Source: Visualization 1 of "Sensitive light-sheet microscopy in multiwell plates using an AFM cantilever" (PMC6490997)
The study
The authors build a light-sheet microscope on a standard inverted stand. A small reflective AFM cantilever beside the sample turns light from the objective into a sheet, and they test it on several kinds of cell imaging.

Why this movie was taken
It is the live, whole-cell 3D test. A human HEK293A cell on a glass coverslip expresses rat LAMP1, a lysosomal membrane glycoprotein, fused to mEos4b. A brief 405 nm exposure photoactivated part of the mEos4b, which was then imaged with 561 nm light. No drug or other treatment is described. Each frame is a 3D rendering of one deconvolved stack (40 planes, 500 nm steps), one stack every 2 s; the printed clock runs from 00:00 to 01:26 (min:s). Colour codes depth in µm, not different markers; no colour key is shown. The red box carries axis ticks labelled 5 and 10, presumably µm. Mean intensity was normalised to correct for bleaching.

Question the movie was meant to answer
How are the LAMP1-labelled lysosomes arranged through the cell's volume, and what, if anything, do they do over time?

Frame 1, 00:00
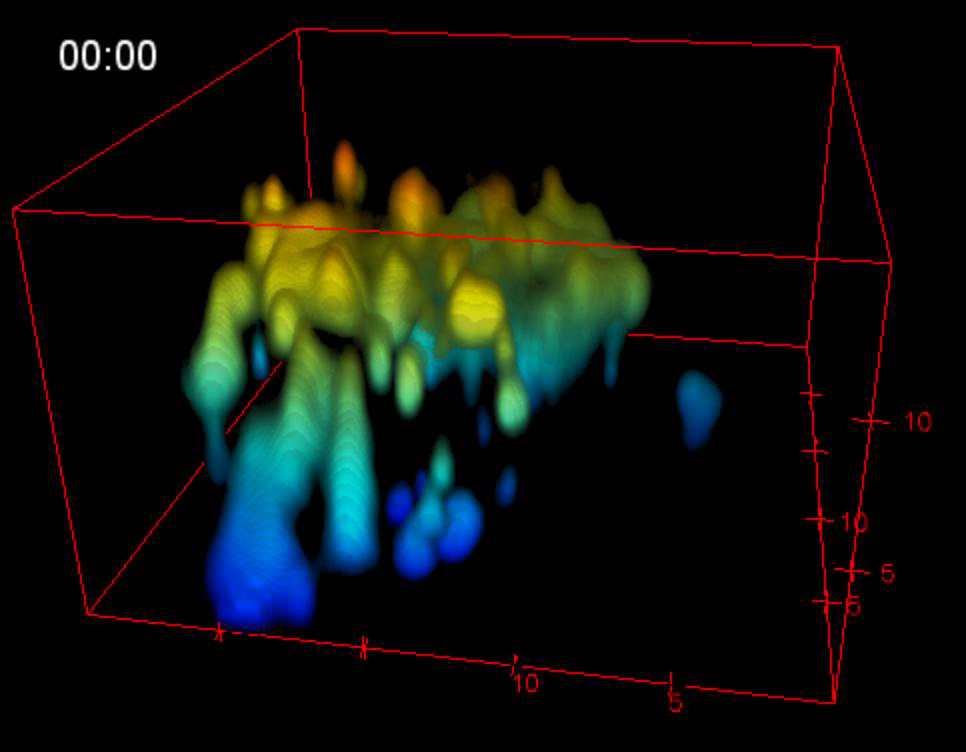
Lysosomes are the cell's acidic degradative compartments, receiving cargo by fusing with late endosomes and autophagosomes. LAMP1, a heavily glycosylated protein of their limiting membrane, also marks late endosomes, so the reporter shows both; only its photoconverted share is seen here. In other cells, kinesins carry these organelles outward along microtubules and dynein brings them back, giving a crowded perinuclear pool and a sparser peripheral one, linked by runs, pauses, fusion and fission. This untreated cell therefore tests baseline behaviour. Motor runs near 1 µm/s would cover about 2 µm between stacks, so slow shifts should be traceable but fast ones may look like jumps.

At the start, the LAMP1 compartments are unevenly distributed through many micrometres of depth. Most crowd into a broad, lumpy mass at one depth range, probably the perinuclear pool, while small separate bodies lie at the opposite depth end and one sits well apart laterally. Thick columns span the levels between; these are more likely stacked organelles, stretched by poorer axial resolution, than single tubules. The nucleus might occupy part of the unlabelled space beside the mass, but neither it nor the cell edge is marked. One time point cannot say which organelles are moving.

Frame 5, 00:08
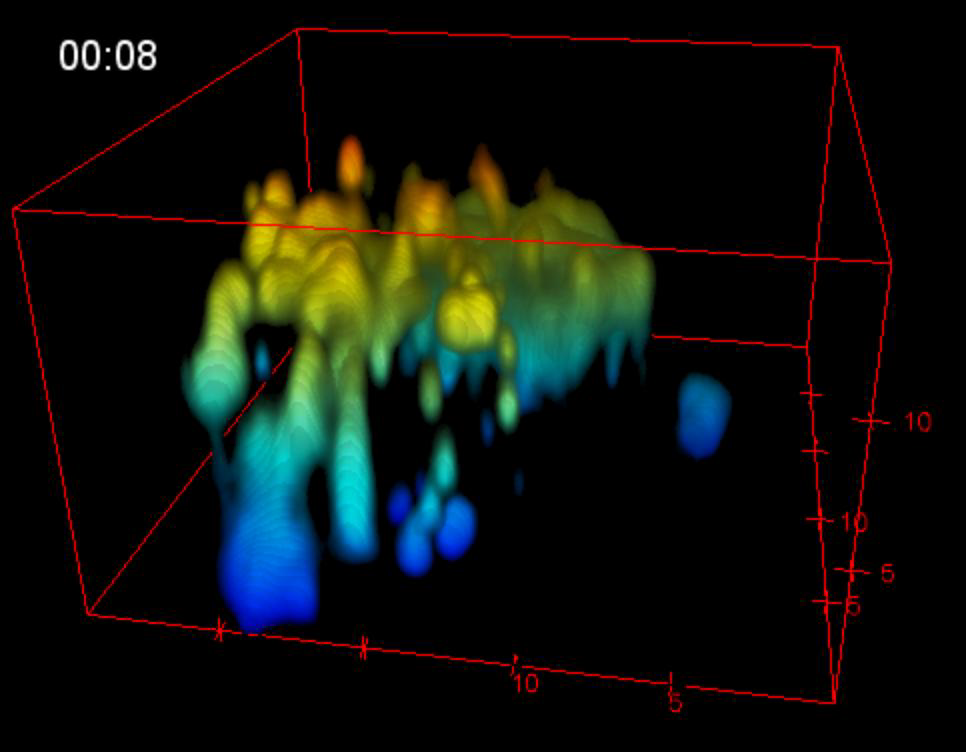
Over these 8 s the cell holds most of its LAMP1 compartments nearly in place while a few shift slowly. The broad mass, the thick columns and the cluster at the opposite depth end all persist, so these organelles are probably tethered, crowded or paused between motor runs.

One small body below the mass drifts steadily sideways by roughly half to one micrometre, about 0.1 µm/s. That is well under a typical motor run, and fits confined drift or brief, interrupted motor pulls. Another small body, which hung from the mass at the start, is no longer distinct by 00:02. It may have docked, fused or simply moved too close to resolve; a shared outline does not prove membranes joined.

A faint peripheral body shrinks progressively. The isolated lateral one gains nearly half its projected area in the first 2 s, then holds that size. Both probably reflect changing signal at the rendering threshold, since mean normalisation cannot correct each organelle's brightness, rather than loss or growth of membrane. No sustained inward or outward flow appears.

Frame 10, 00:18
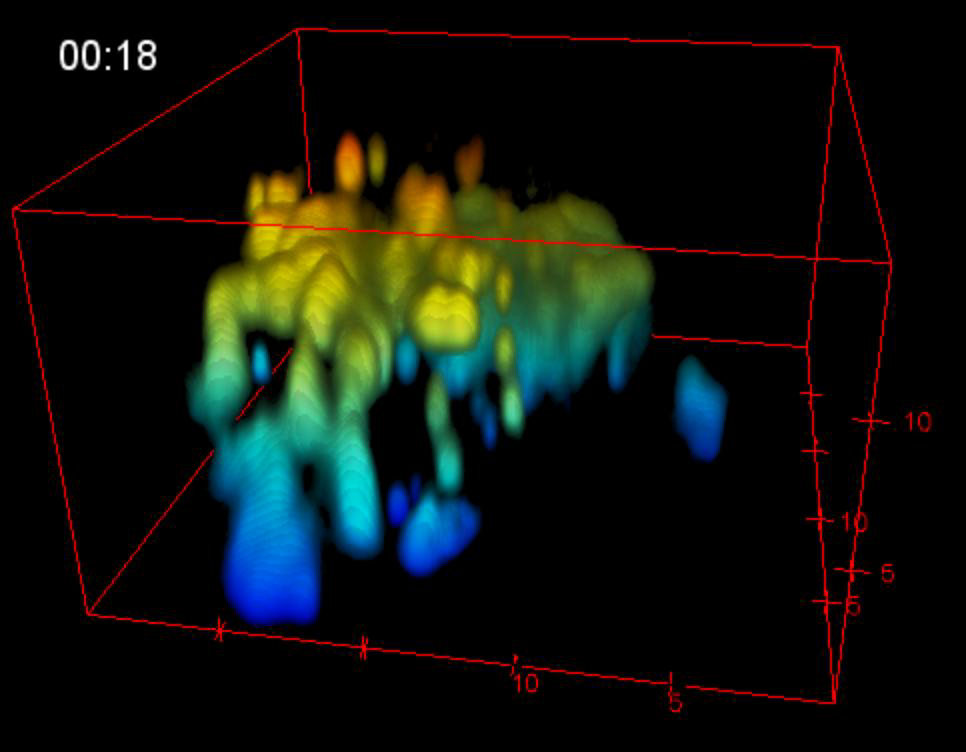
The LAMP1 compartments keep their overall arrangement while neighbours rearrange over about a micrometre, and one small carrier leaves the edge of the pool. On the flank facing the isolated lateral body, the mass puts out a slender extension at 00:10. Its tip brightens into a distinct body by 00:12, stands free about half a micrometre further out at 00:14, and has almost faded by 00:16. Motor-driven budding or departure toward the periphery would explain this, though an organelle already there could have crossed the signal threshold. A faint companion lies on the facing side of the lateral body from 00:10 and is gone by 00:18, so an exchange between the two is possible but not shown.

The rounded body on the near face of the mass widens on one side within 2 s, becomes two-lobed, then draws in its opposite side, shifting its centre by somewhat under 1 µm over 10 s. Probably a neighbouring lysosome came alongside and the pair moved or turned together; docking, fusion and deformation of one organelle remain possible.

At the opposite depth end, two separate bodies draw together and share one outline by 00:18. This would suit tethering before fusion, but contents mixing is not tested. The dim body that was shrinking earlier drops out. No sustained inward or outward flow follows.

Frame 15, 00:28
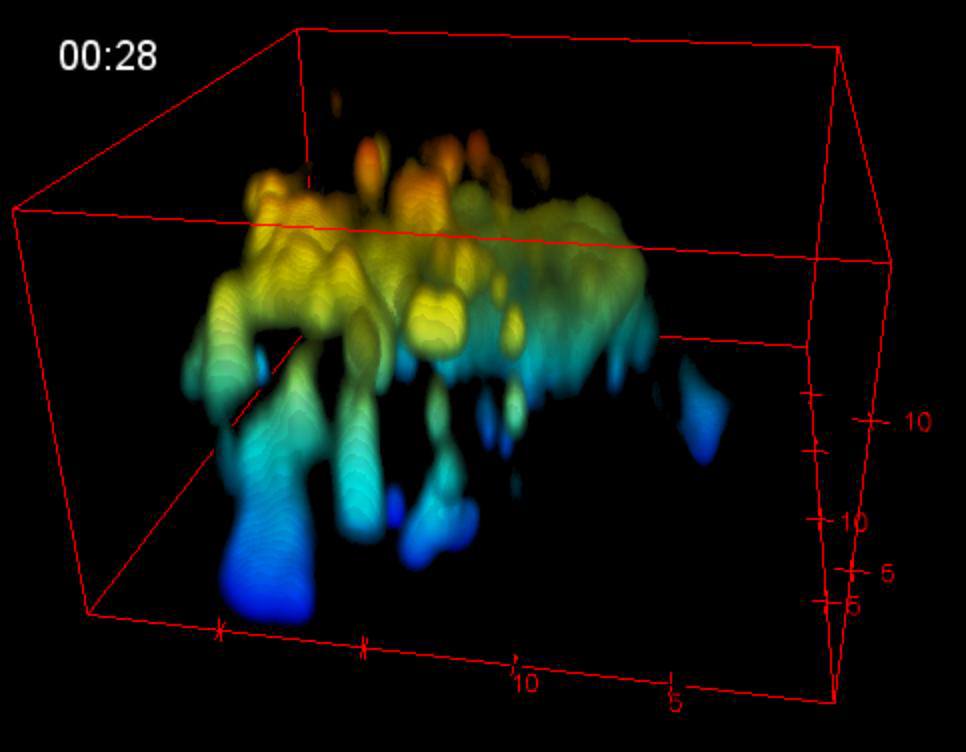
The LAMP1 compartments keep exchanging partners locally, with contacts that form and break within seconds. Beside the rounded near-face body, a small organelle draws away from the one below it, shares an outline with the rounded body at 00:24, and is separate again by 00:26. This could be a brief "kiss-and-run" contact, as described between late endosomes and lysosomes elsewhere (PMC5026700), but overlap along the viewing direction would look the same.

One thick column thins steadily where it meets the mass from 00:22, leaving only a faint link by 00:28. The slender chain also parts, its lower body now touching the deep pair, which remains joined but lobed. These weakening links favour stacked organelles over permanent tubules, though fission is possible.

On the far side of the mass, a small body drifts steadily almost 1 µm at about 0.1 µm/s, again slower than a sustained motor run. Faint bodies gradually appear nearby, either arriving carriers or signal crossing threshold. The pool as a whole neither spreads nor gathers.

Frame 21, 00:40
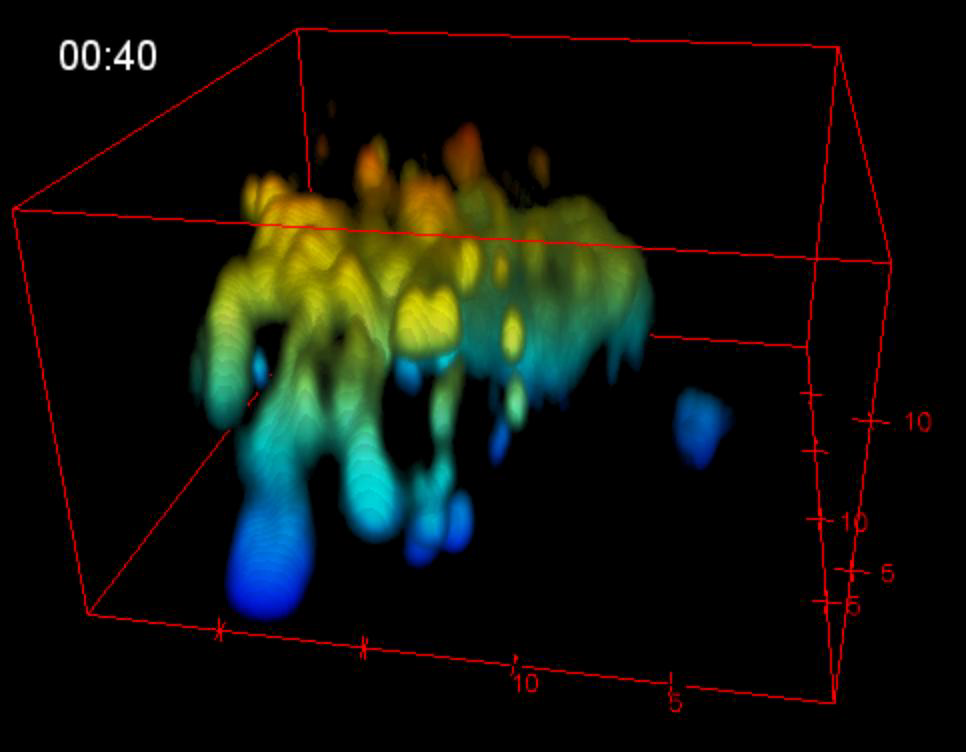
The crowded LAMP1 pool stays in place while its neighbouring compartments part and rejoin, which suggests reversible contacts rather than lasting fusion. The column already thinned at 00:28 loses its last link to the mass by 00:32, and the neighbouring column's link weakens sharply at the same time. Both regain a bridge from 00:34, and the bridges are thick again by 00:40. Stacked lysosomes shifting apart and together, or signal crossing threshold, could explain the gaps and their closure better than completed fission.

The neighbouring column changes fastest. Between 00:36 and 00:38 its deep end broadens and its edge advances about half a micrometre toward the deep pair, just as a tiny adjacent body disappears. The column's organelles may have taken it up by docking or fusion, but it could equally be hidden behind them.

The deep pair, joined since 00:18, largely separates by 00:40, favouring tethering or overlap over completed fusion. The rounded near-face body becomes two-lobed again, consistent with two closely apposed organelles. There is still no net inward or outward transport.

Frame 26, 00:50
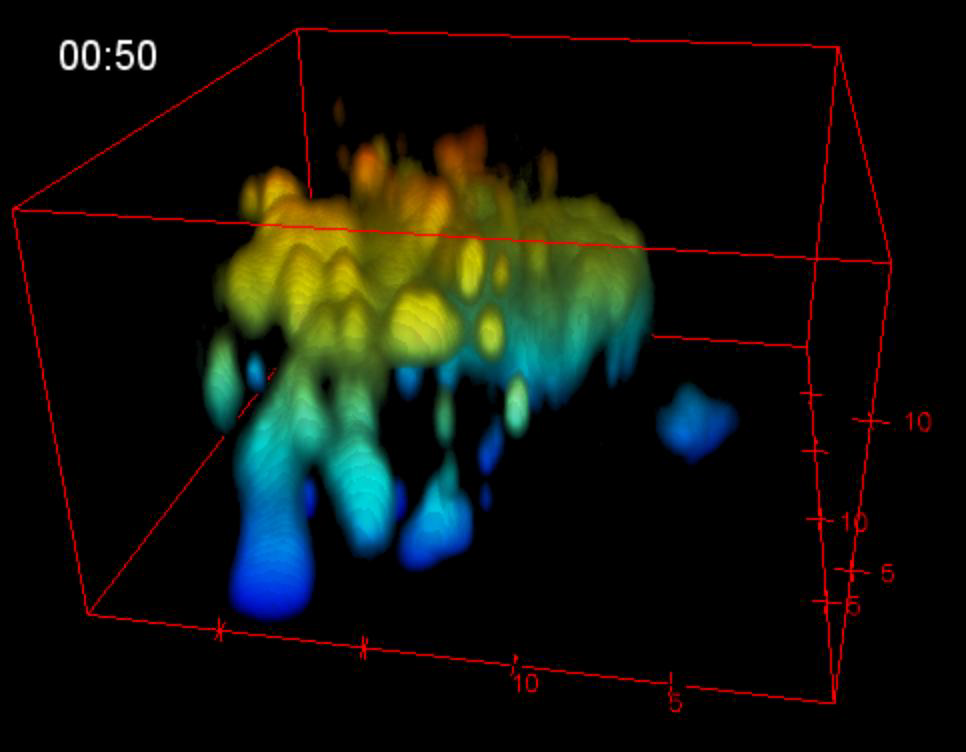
The LAMP1 compartments keep trading contacts, and the outermost column comes apart in stages. It narrows from 00:42, and at 00:44 its deep tip reaches toward the neighbouring column. By 00:46 a faint body lies between them, and by 00:48 it shares the neighbour's outline. The column's middle meanwhile becomes a separate body below the mass, its upper part a rounded lobe of the mass. A small lysosome or late endosome may have been handed from one cluster to the next, perhaps along a microtubule; fission of a tubule is possible, but no membrane neck is resolved. This margin loses about half its share of the labelled signal in 8 s, so members probably also drew back into the mass, moved behind it or dimmed.

The two-lobed near-face body parts further at 00:42, then rounds into a single outline from 00:46. This is compatible with fusion, although one organelle may have moved behind the other. A small neighbour drifts about 0.7 µm toward it, leaving its former partner behind.

The deep pair rejoins by 00:50, again suggesting reversible apposition. The isolated lateral body widens, by deformation or an arriving neighbour. Away from the dismantled column the pool keeps its place.

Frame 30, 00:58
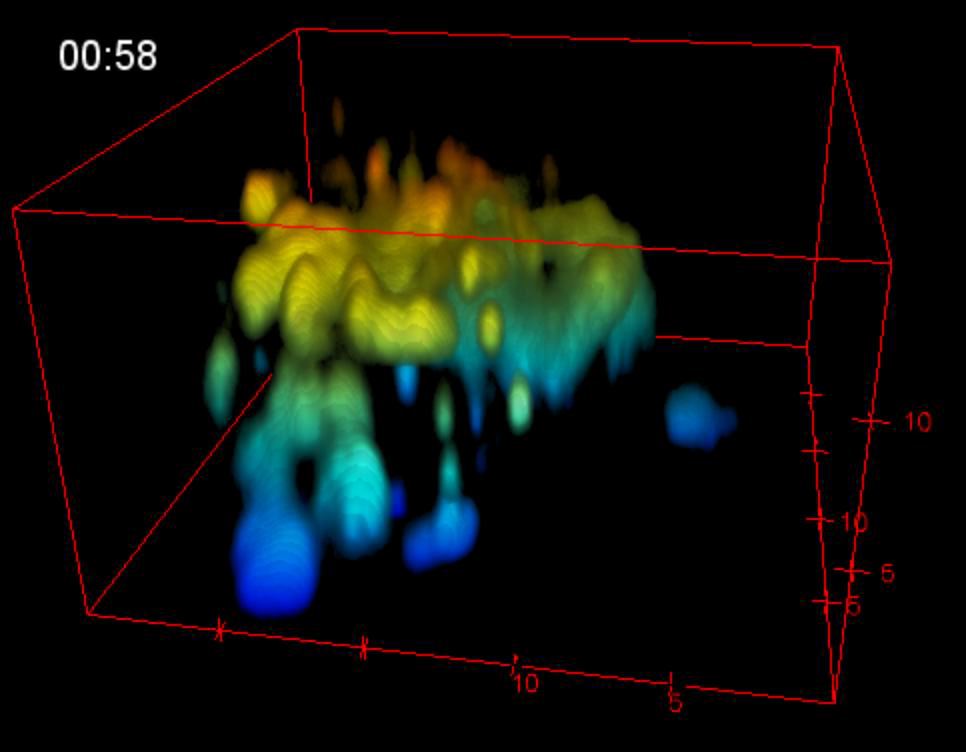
The LAMP1 compartments keep re-pairing within an otherwise stationary pool, and the rounded near-face body now gains a new partner. It stays round through 00:54, then within 2 s shares an outline with a neighbouring lobe of the mass. By 00:58 the two form a saddle with separate peaks, which suits freshly apposed or docked lysosomes better than completed fusion.

The two remaining columns may trade a member. A faint body between them at 00:54 becomes a lobe on the inner column by 00:56 as the outer column's middle narrows, resembling the possible hand-off from the column that came apart earlier. A second small body joins the inner column's upper stem.

A small deep body nearly vanishes after 00:56 as a tapering extension appears on the mass about 1 µm away. This could be a fast motor-driven hop, though signal near threshold is equally plausible. The isolated lateral body sheds a tiny companion, then touches it again by 00:58, favouring a neighbour over deformation as the cause of its earlier widening.

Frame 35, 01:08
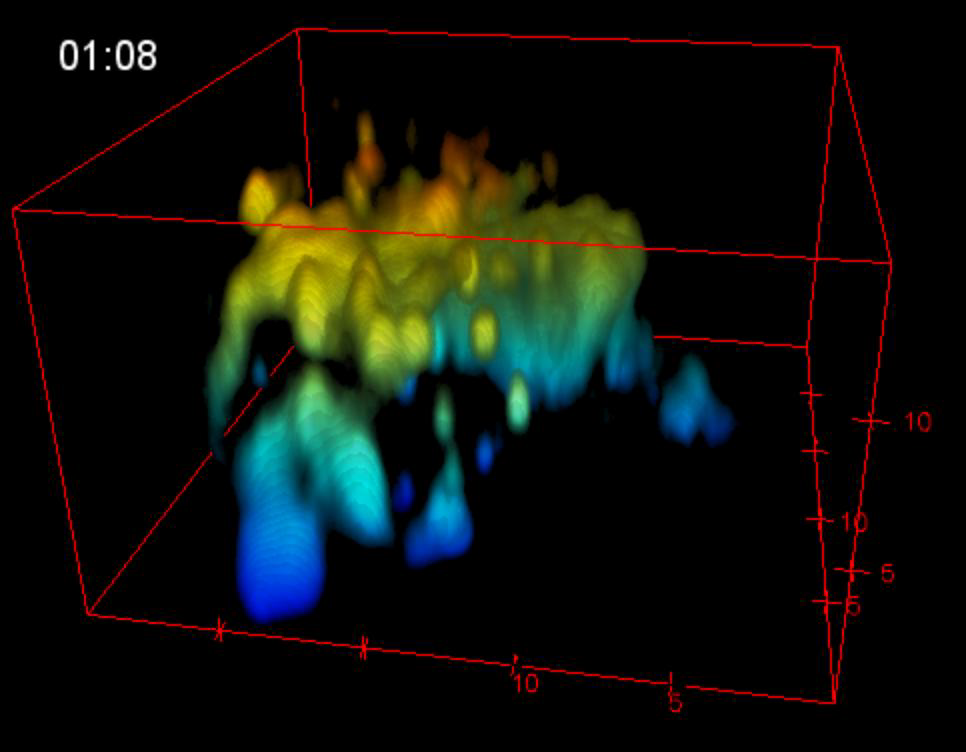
The LAMP1 compartments keep re-pairing, and the pool's edges now also reach outward. One marginal lobe of the mass lengthens from 01:02 toward a separate body below it, meets it by about 01:06 and forms a continuous arm by 01:08. This could be motor-driven stretching followed by docking or fusion, or several organelles lining up.

On the opposite flank, where a small carrier left the mass at 00:12–00:14, bodies again appear beyond the mass from 01:04 and nearly bridge the gap to the isolated lateral body by 01:06, as that body gains a peak and then a second lobe. This flank's share of the signal rises by nearly half over the interval. Outward-moving carriers, probably kinesin-driven, would explain this, though their direction cannot be proven at 2 s intervals.

The near-face saddle compacts by 01:02, then re-cleaves by 01:08, again favouring apposition over completed fusion. The columns merge near their tops and largely detach from the mass. The vanished deep body returns as the tapering extension disappears, so the suggested hop either reversed or was signal near threshold.

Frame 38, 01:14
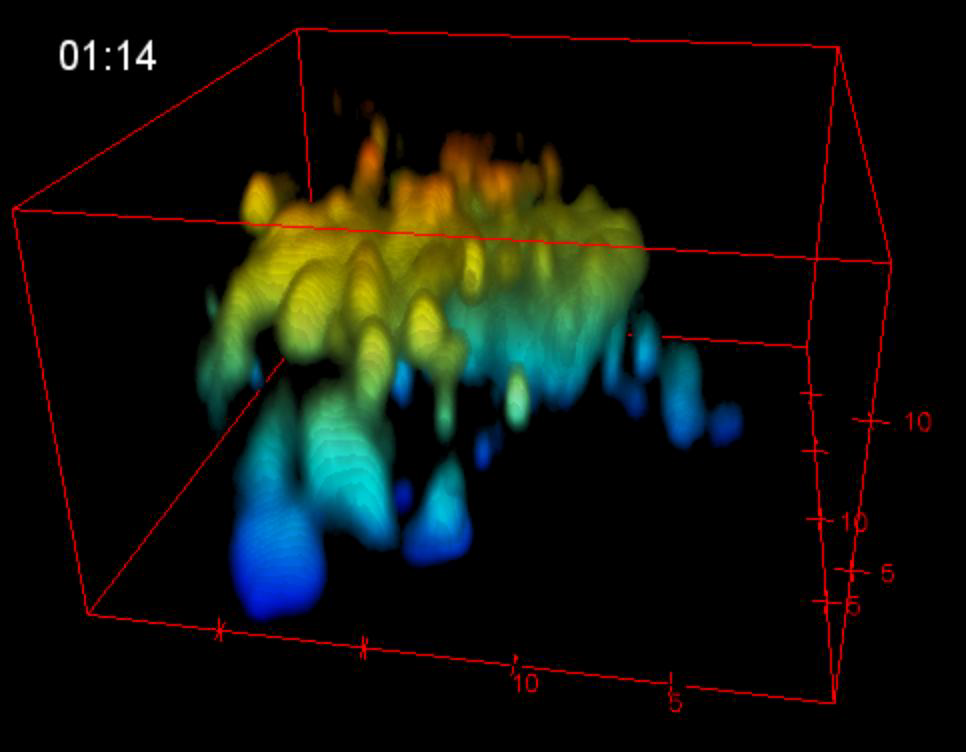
The LAMP1 compartments keep shuffling locally, and the pool's two margins now differ. The marginal arm shortens and becomes lobed by 01:14, which suits lined-up organelles separating or a stretched one recoiling. On the opposite flank the outward spread grows instead: from 01:10 two small bodies stand clear between the mass and the isolated lateral body, which lengthens by about a third in depth as its second lobe draws away. By 01:12–01:14 this flank holds over 5.5% of the labelled signal, against about 3.5% at 00:58. Small carriers arriving from the mass would explain this, probably along a shared track, but organelles moving in from the side or brightening past threshold could look alike.

The near-face saddle resolves into two bodies by 01:12, further evidence that its shared outline was apposition rather than completed fusion. A small neighbour approaches it, covering over half a micrometre in the first 2 s and then slowing. This burst, quicker than the earlier drifts, might be a brief motor pull. The neighbour also dims, and by 01:14 meets the slender body below, probably by docking or overlap. That body has now parted from the deep pair. The columns, joined near their tops at 01:08, largely separate again.

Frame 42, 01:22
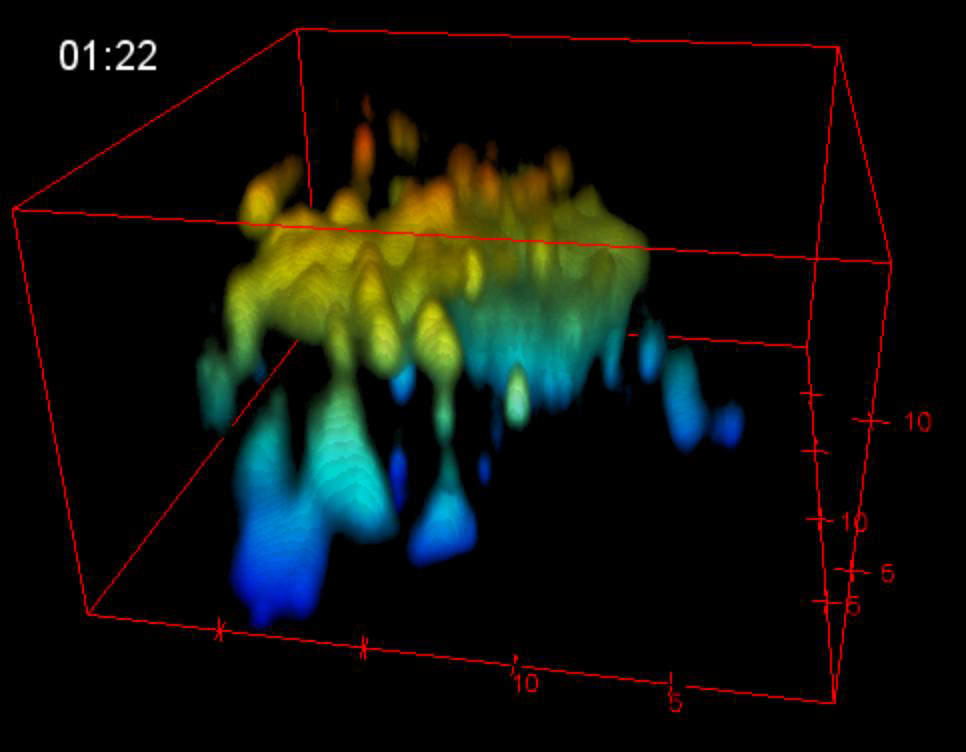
The LAMP1 compartments continue brief pairing, and one carrier now makes what looks like a true motor run. A small body appears beside another beneath the mass at 01:16, moves away about half a micrometre by 01:18 and twice as far again by 01:20, and by 01:22 joins a stationary neighbour into one elongated outline about as large as the two together. It covers roughly 2 µm or more in projection over 6 s, at about 0.25–0.5 µm/s, faster and more persistent than earlier drifts and approaching the median near 0.6 µm/s measured for active lysosome transport in other cells (PMC3908945). Transport along a microtubule is likely, though the motor is unknown and the final contact could be docking or overlap.

The near-face body pulls back from the inner column by 01:18 and presses against the mass, and a slender bridge from the mass reaches that column by 01:22. The small neighbour and slender body become a beaded chain touching the deep body again, fitting lined-up organelles or a thin tubule. The marginal arm's lower part separates, supporting lined-up organelles over one recoiling tubule. The main mass stays put, and the bodies around the isolated lateral one persist.

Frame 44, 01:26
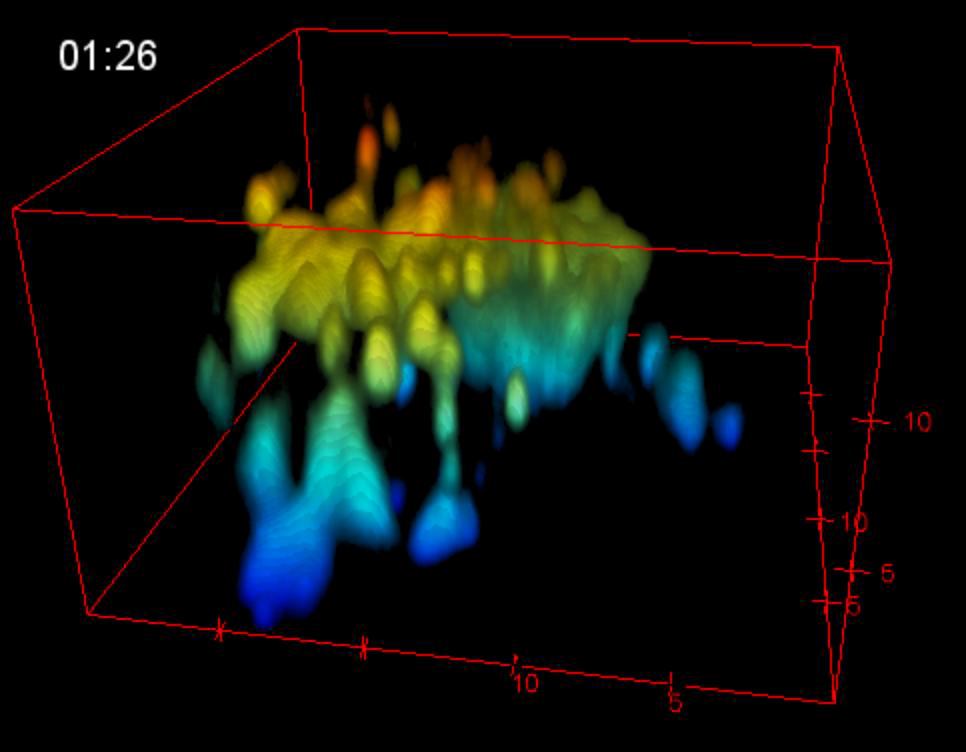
The LAMP1 compartments end as a crowded pool holding its place while members pair and part. The near-face body, pressed against the mass at 01:22, cleaves from it by 01:24 and stands clear by 01:26, one more contact that did not become lasting fusion. At the top of the beaded chain, one outline lengthens and splits into two offset lobes; the chain still reaches the deep body, which is itself lobed again. Lined-up organelles explain this better than one tubule, though a tubule is not excluded.

The elongated body beside the inner column, probably the motor-run carrier with its neighbour, compacts within 2 s, then largely disappears against that column. Docking, occlusion or falling signal could each explain this.

Over the whole 86 s, this untreated cell shows mostly short, reversible movements and one likely motor run, while its mass stays in place. Its margins do change: the outermost column came apart and most of its signal never returned, whereas the group around the isolated lateral body grew and persists, its flank now holding about 5.6% of the signal. That suggests local delivery outward, but without a cell edge or tracks neither flow nor its direction is proven. Fusion and fission remain unproven because contents and membrane continuity were not tested.

